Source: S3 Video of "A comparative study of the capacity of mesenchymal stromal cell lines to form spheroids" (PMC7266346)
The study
The authors place bone marrow mesenchymal stromal cells in U-bottomed wells with methylcellulose medium and compare cell lines (human HS-27a and HS-5, mouse MS-5) with primary human cells, asking whether and how each makes three-dimensional aggregates, and following size, cell number, proliferation and cell death.

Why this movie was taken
It is the HS-5 example in a set of four time-lapse movies, one per cell type. HS-5 is a human bone marrow stromal line immortalized with papilloma virus E6/E7 genes. 30,000 cells were seeded in one well of a U-bottomed 96-well plate, in medium with 0.5% methylcellulose (Methocult SF H4236), and filmed on an inverted Nikon Eclipse TI-S microscope with temperature and CO2 control. The image is a single greyscale panel that looks like transmitted light; no fluorescent marker is mentioned. The printed clock (h:min) runs from 00:00 to 23:40; about 285 distinct frames suggest roughly 5 min per frame. Scale bar 200 µm.

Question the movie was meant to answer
How do HS-5 cells behave after seeding under these conditions, do they assemble together, and if so how fast and into what shape?

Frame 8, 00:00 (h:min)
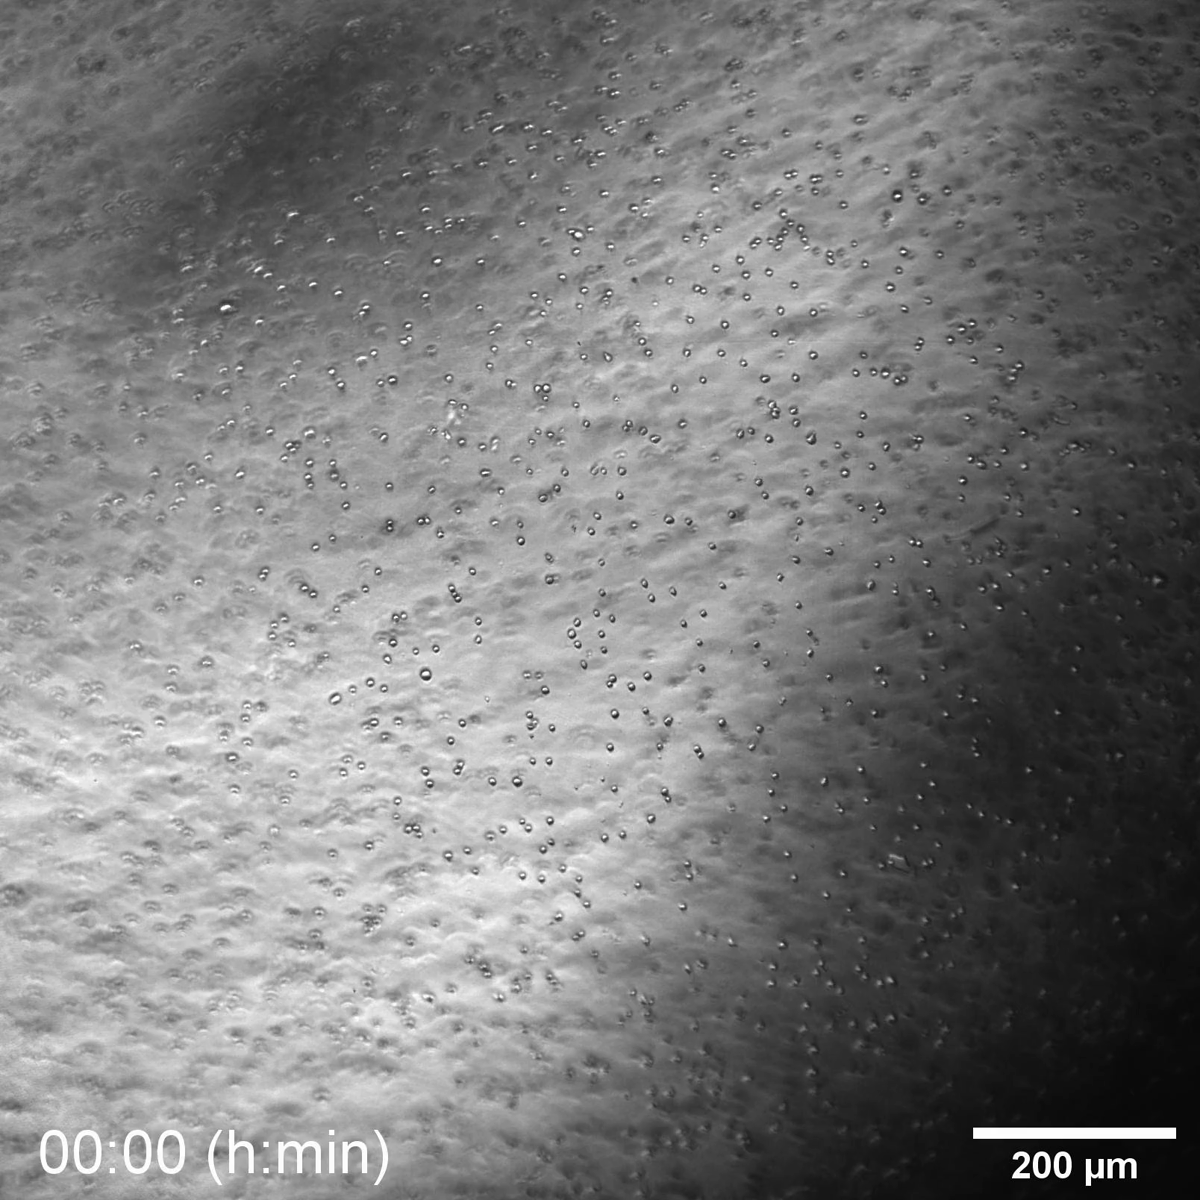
HS-5 cells are bone marrow stromal fibroblast-like cells, immortalized by E6/E7, which disable p53 and Rb. On a culture surface, such cells normally spread through integrins and pull on it with actomyosin. Here they sit in a U-bottomed well in viscous methylcellulose medium, which gives integrins little to grip. Gravity and the curved floor should bring cells together, so the strongest partners available are neighbouring cells and any matrix they secrete. In other mesenchymal spheroids, fibronectin-bound integrins and cadherins make the first links, then cortical contraction compacts the mass. The movie asks whether HS-5 cells do this, how fast, and into what shape.

At time zero the population is still a suspension of single cells. Nearly every sharply focused cell is a round, refractile body roughly 10 µm across, without visible protrusions, as expected for recently detached cells whose cortex is tense and whose adhesions are gone. Neighbours are mostly separated by one to several cell diameters. The few pairs and short chains could be chance contacts, incomplete dissociation or recent divisions; one frame cannot tell. Many cells are blurred because they lie at other depths, probably still sinking or resting on the sloping wall. No aggregate, and no preferred centre of gathering, is yet evident.

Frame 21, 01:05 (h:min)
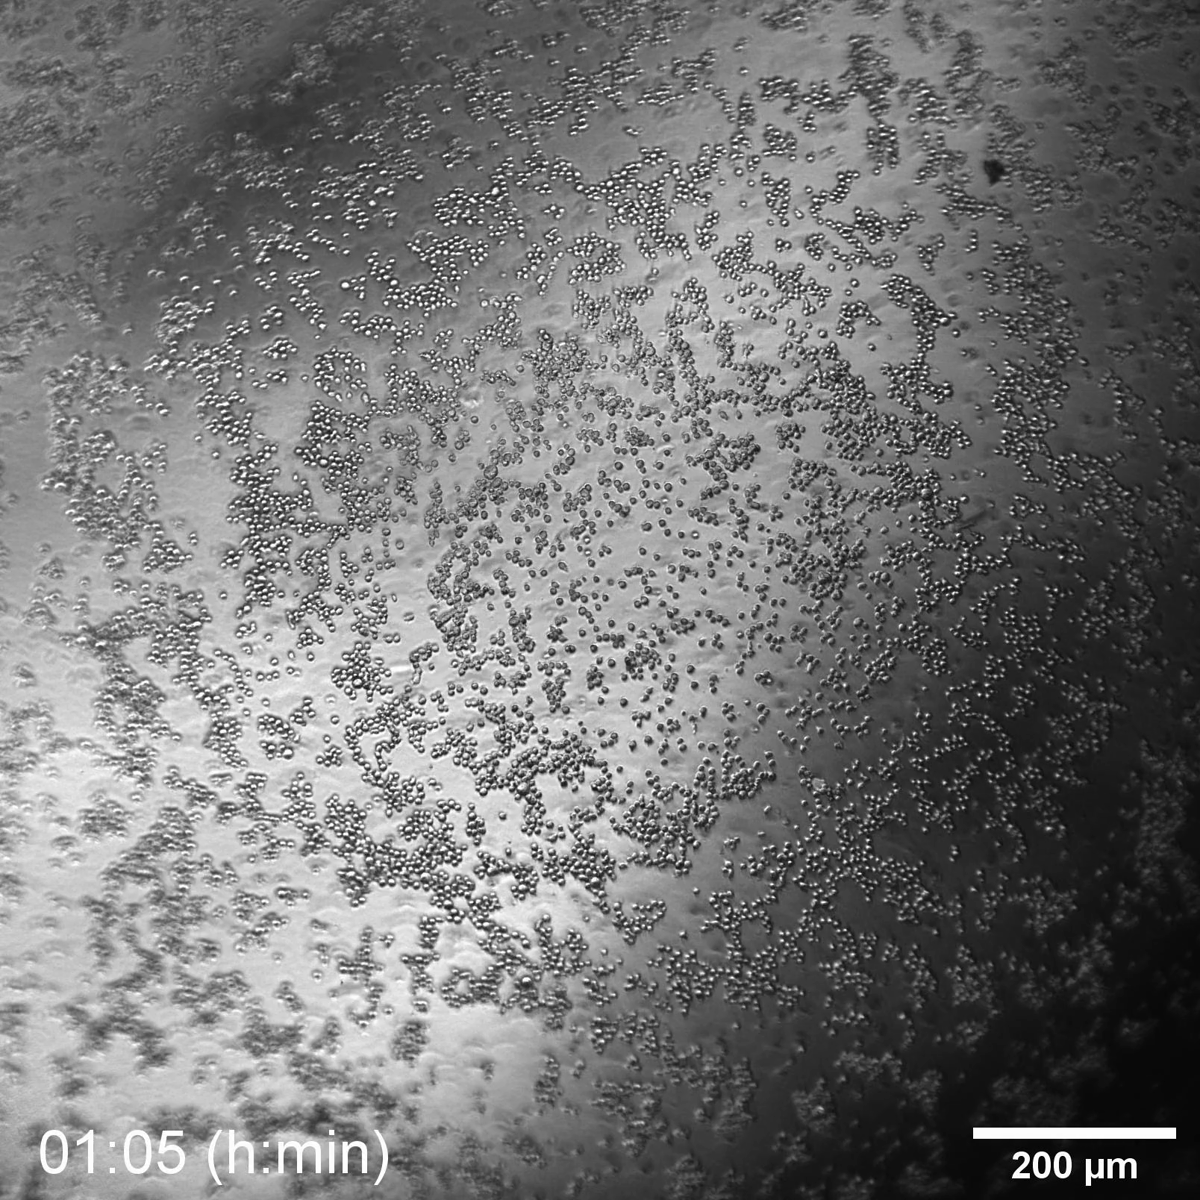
HS-5 cells settle onto the well floor, link into many small, loose groups, and already begin sliding towards the well bottom. Sharply focused cells increase many-fold in an hour, far too fast for division, so arrival from above must explain it, with methylcellulose probably slowing the fall. Until about 20 minutes most cells stay separate. Small clusters become clear from about 35 minutes, and by 01:05 they have joined into irregular, branched patches with bare floor between them.

Out on the slope, cells and a dark clump of debris or dead material move inward together, at about 4-5 µm/min around 00:30-00:40 and 6-8 by 01:05, while cells near the bottom move less than 1 µm/min. The cells remain round and individually outlined, without visible spreading or protrusions, and dead material keeps pace, so gravity on the curved wall explains this better than crawling. It crowds neighbours together, and cadherins or integrin-bound matrix may then hold them. Polymer-induced (depletion) attraction could give the same patches without specific adhesion.

The ragged outlines suggest that contacts hold but contraction has not yet rounded the groups. The central region still contains many single cells, so assembly starts at many sites, not one focus.

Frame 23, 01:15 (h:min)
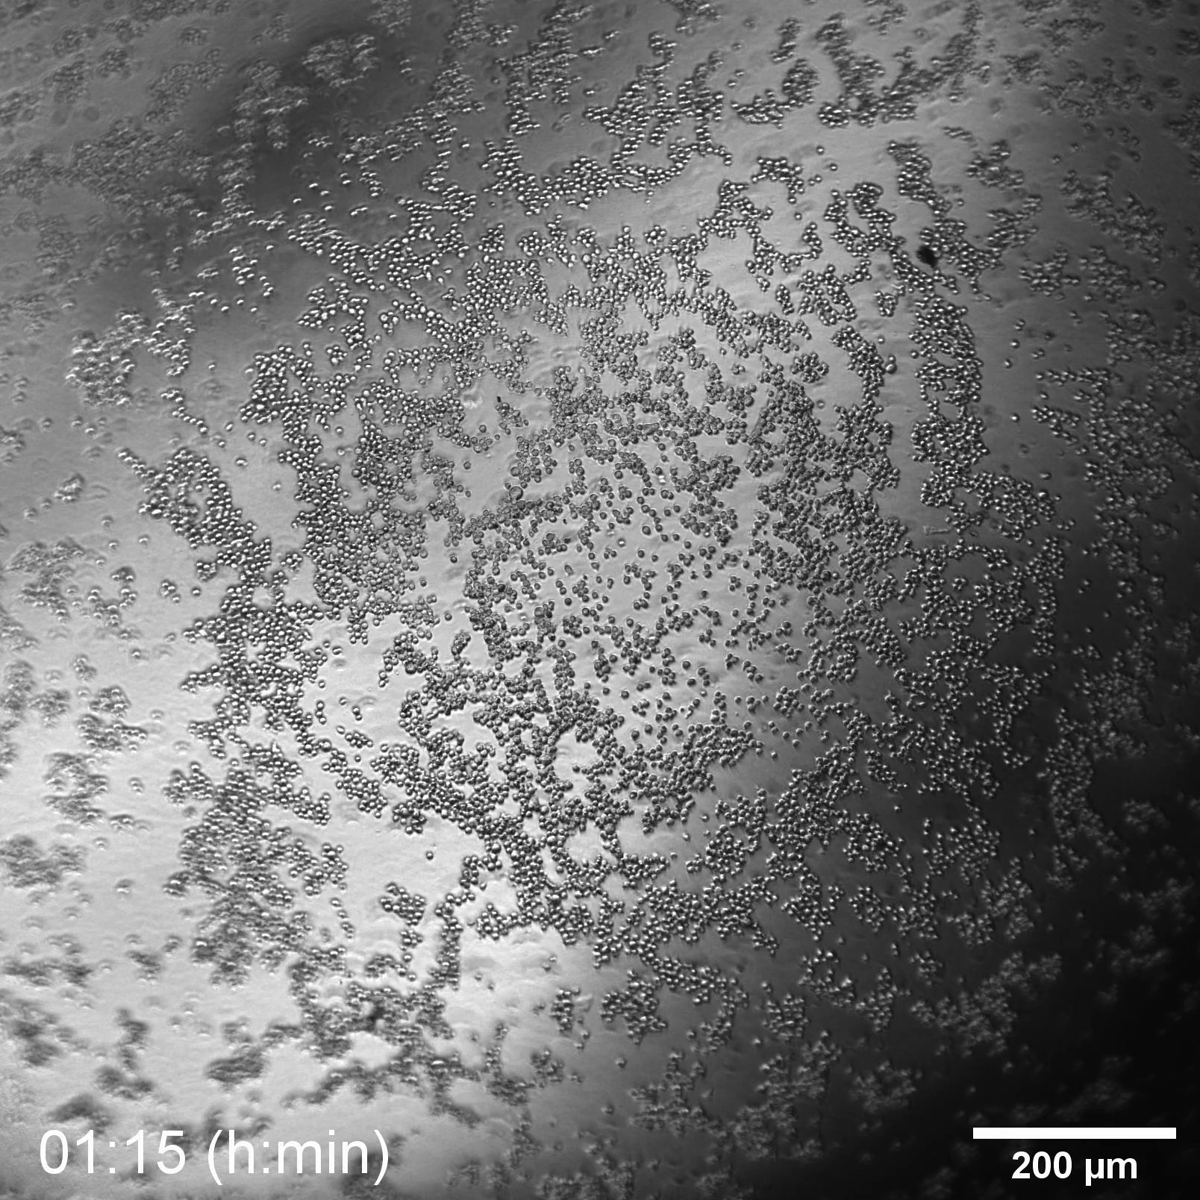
HS-5 groups slide faster down the curved well wall towards its lowest point, and neighbouring patches join on the way. From the flanks, cell patches move inward at about 8-12 µm/min, roughly ten times faster than mesenchymal cells usually crawl. The dark clump of debris or dead material travels about 100 µm inward at a steady rate alongside them. The cells stay round, without visible protrusions, so gravity is the likeliest driver, perhaps helped by fluid flow; growing patches probably sink down the slope faster than single cells because weight rises more than drag.

Many patches bend and merge rather than scatter, joining into branched bands with widening bare floor behind them, so contacts already resist some shear. Whether cadherins, integrin-bound matrix or polymer-induced attraction hold them cannot be told here. Central cells shift less and many remain single, as expected where the floor is nearly flat. The outlines remain ragged, so there is no sign yet of contractile compaction.

The many sites where assembly began are therefore converging on one centre.

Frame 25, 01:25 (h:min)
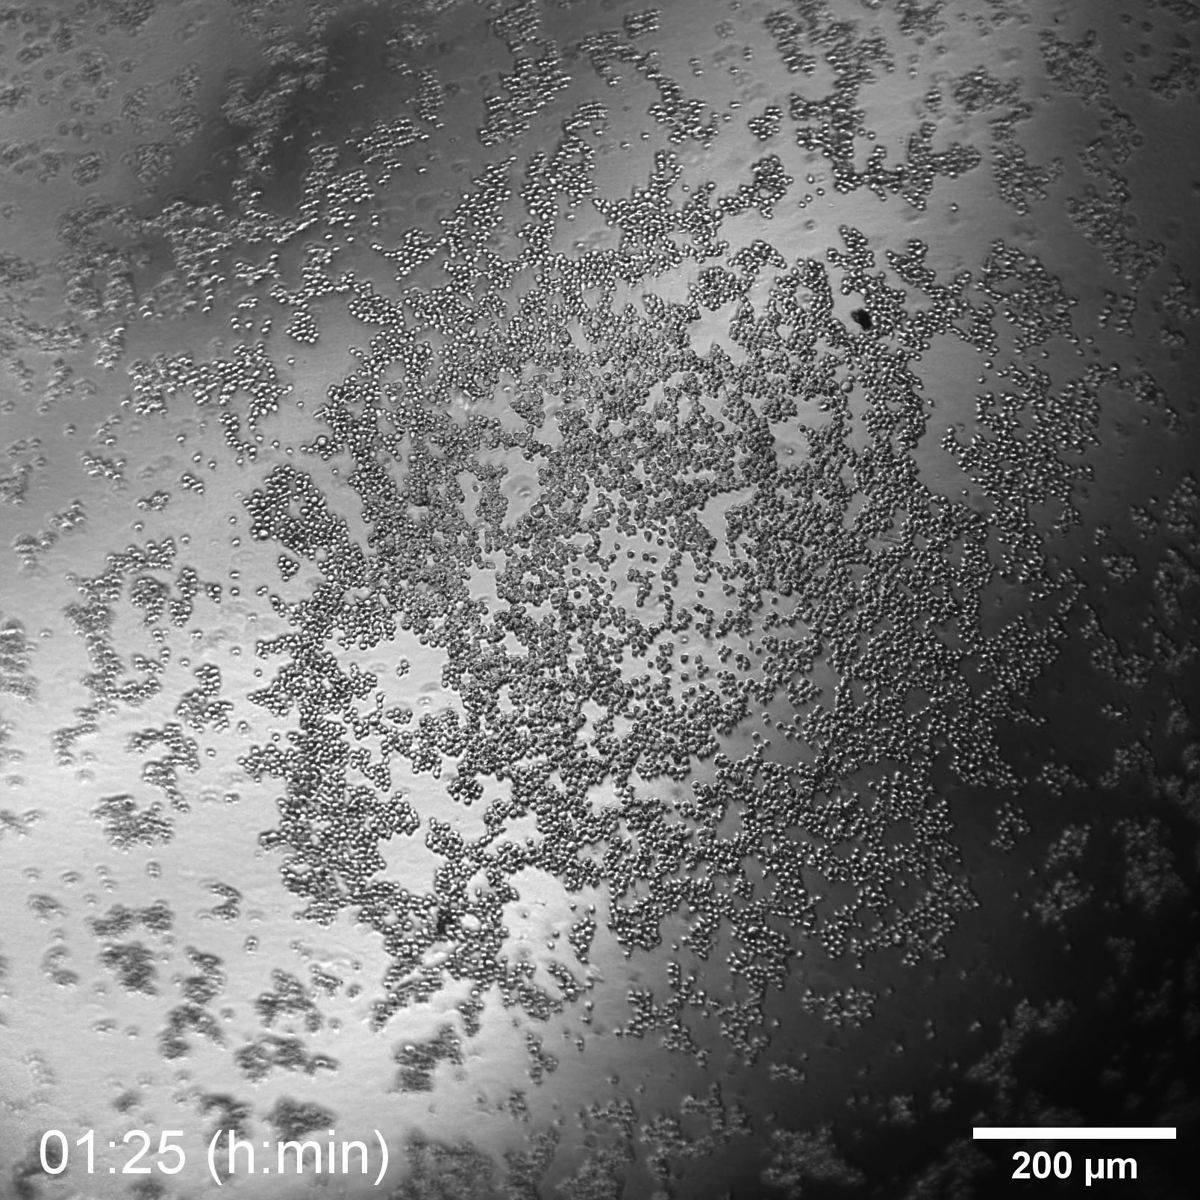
HS-5 cells are being gathered into one broad, porous raft at the well bottom, as patches from all flanks keep sliding inward. Two dark clumps, probably debris, travel with neighbouring cells at a steady 9-11 µm/min over both 5-minute steps, so the cells need not crawl. On the lower left flank, blurred patches sharpen as they move inward, direct support for descent down the curved wall into the focal plane.

The main change is at the centre: the zone of single cells has shrunk to a small core, because arriving groups crowd it and fill many gaps. Several patches keep recognisable shapes while moving and then join neighbours, consistent with contacts that hold under gentle shear, although moving together down the same slope would also preserve shape. The cells remain round and individually outlined, and irregular holes persist in the raft. This is still collection and crowding, with no clear sign of actomyosin-driven compaction.

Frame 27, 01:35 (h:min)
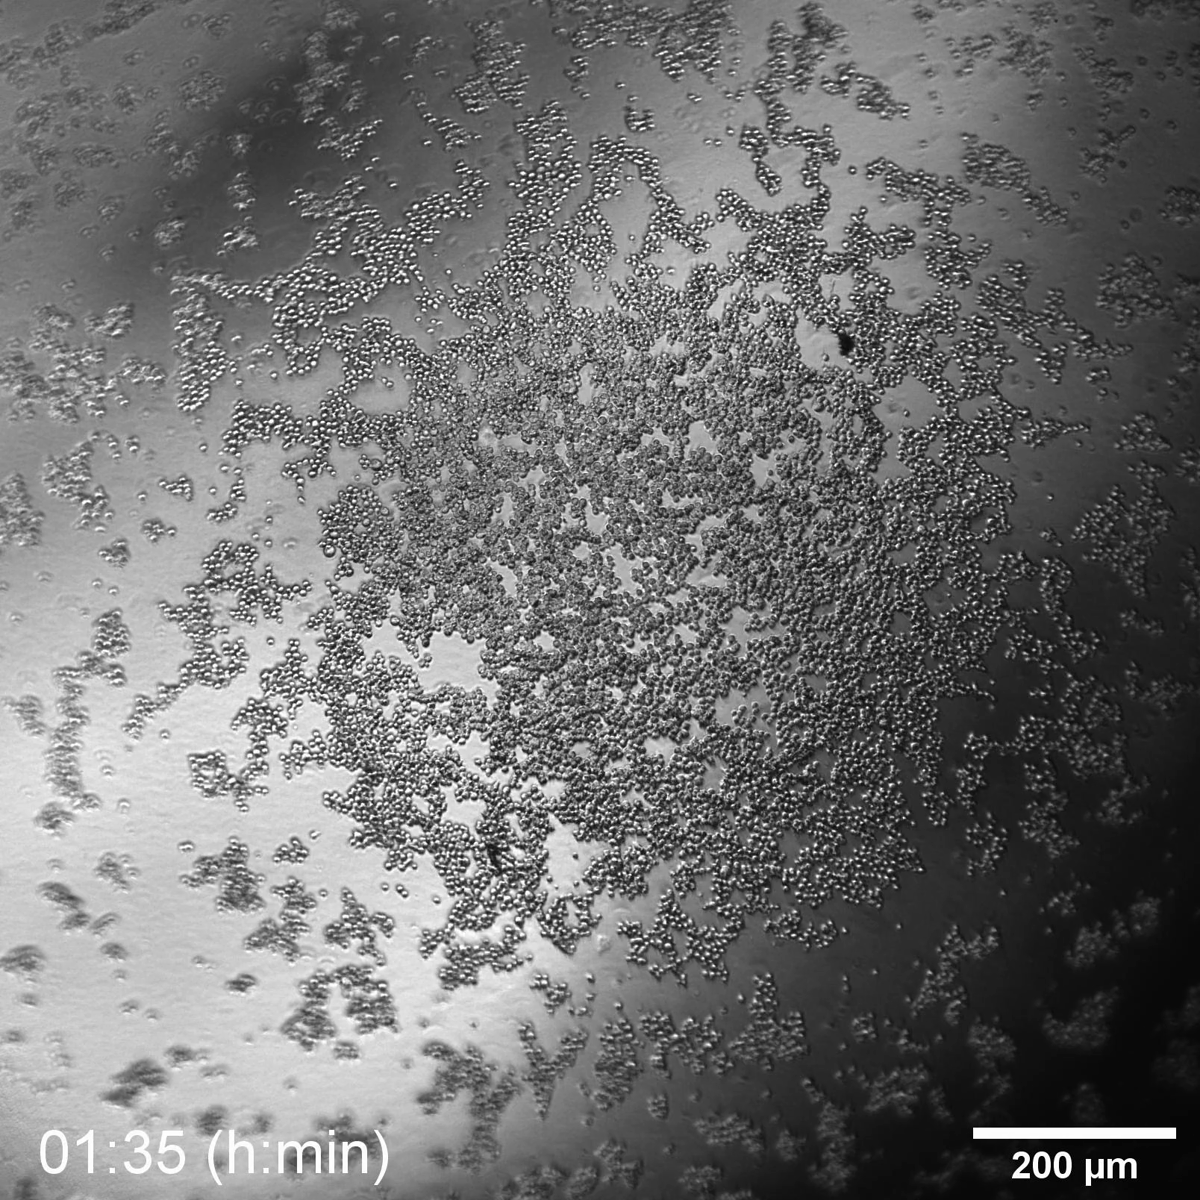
HS-5 cells have now closed the central zone of single cells, so the well bottom carries one nearly continuous raft pierced by small, irregular pores. Gravity probably packs the cells from outside: patches on the lower left slope still slide inward at about 10 µm/min, while the ring-shaped patch at the raft's left margin moves at roughly 6-7 µm/min and joins it. Slower movement nearer the bottom fits a flattening floor and resistance from cells already there. The dark clump at the upper right margin also slowed, hardly moving in the first 5 minutes and then travelling at about 5 µm/min, so the earlier uniform 9-11 µm/min did not persist.

Former single cells now touch several neighbours, giving cadherins or matrix-bound integrins more opportunity to form bonds, though bonding itself is not visible. Cells remain round and separately outlined, and the margin stays ragged, so pore closure is explicable by crowding without actomyosin contraction.

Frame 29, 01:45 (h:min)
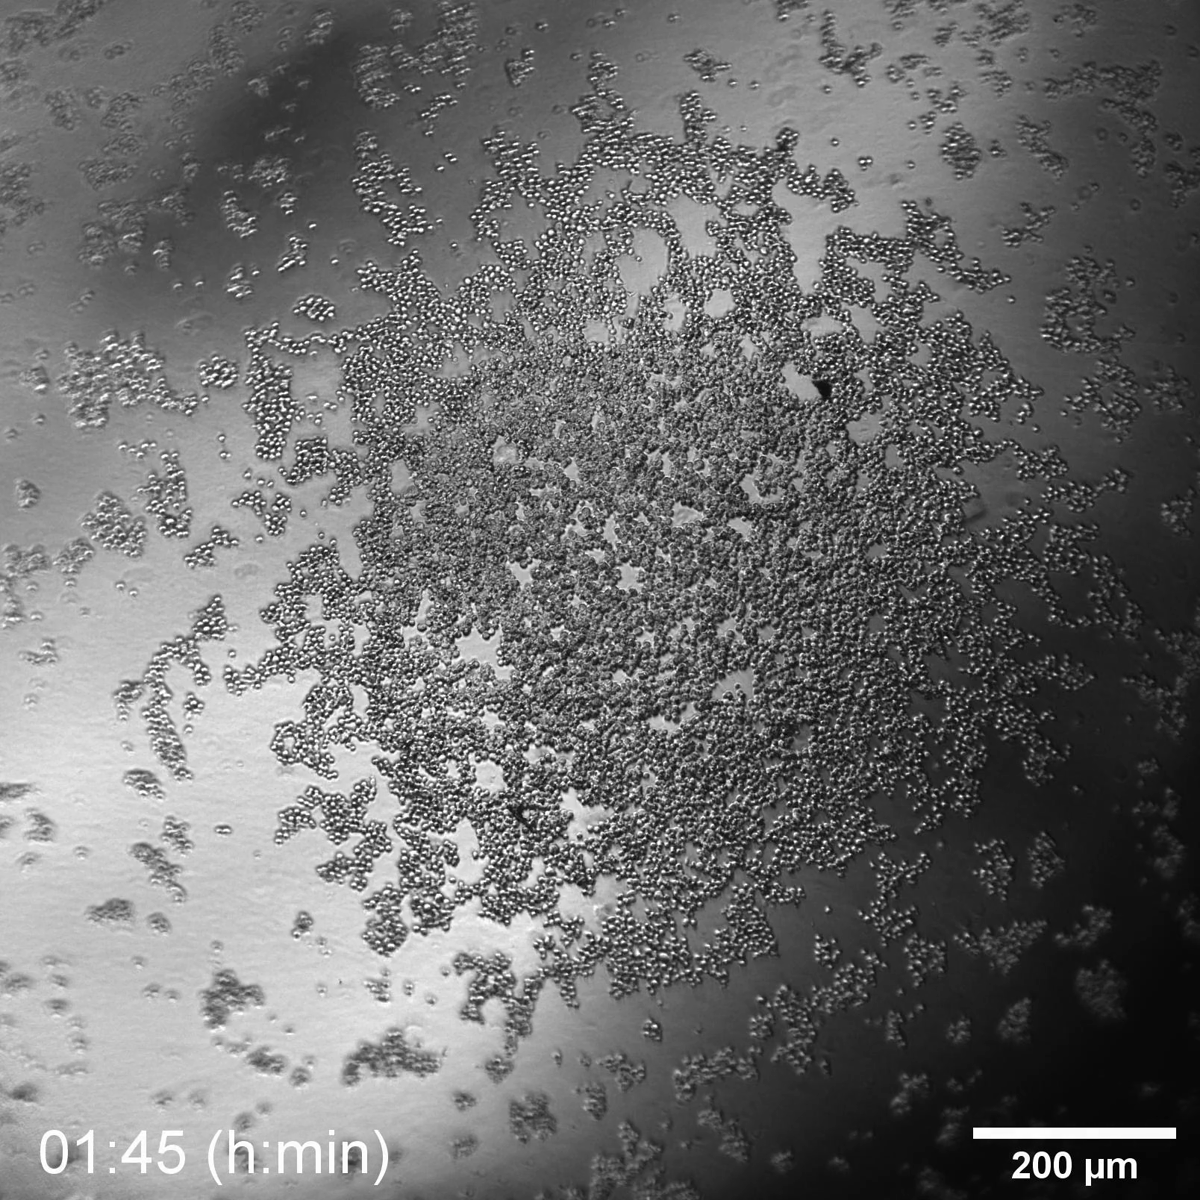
HS-5 cells are feeding the raft from its margins while the cells already in it are pushed closer together. On the lower left flank, a two-lobed patch slides inward at a steady 10-11 µm/min and docks with the raft by 01:45. A ring-shaped patch nearby approaches at 8-9 µm/min and keeps its central hole, which suggests that its contacts resist rearrangement. Bands from the upper flank also arrive, joining the raft as a net with large pores still enclosed.

Cells inside the outer raft are moving too: both dark clumps embedded there travel inward at about 5 µm/min, and the large pores on the lower left side shrink. This gradient, fast on the slope and slower within the raft, fits gravity squeezing a weakly held sheet into the bowl. Early contraction could contribute, but cells stay round and individually outlined and the margin stays branched. Darker, denser packing near the centre may mean that cells are beginning to overlap, though this view cannot measure thickness.

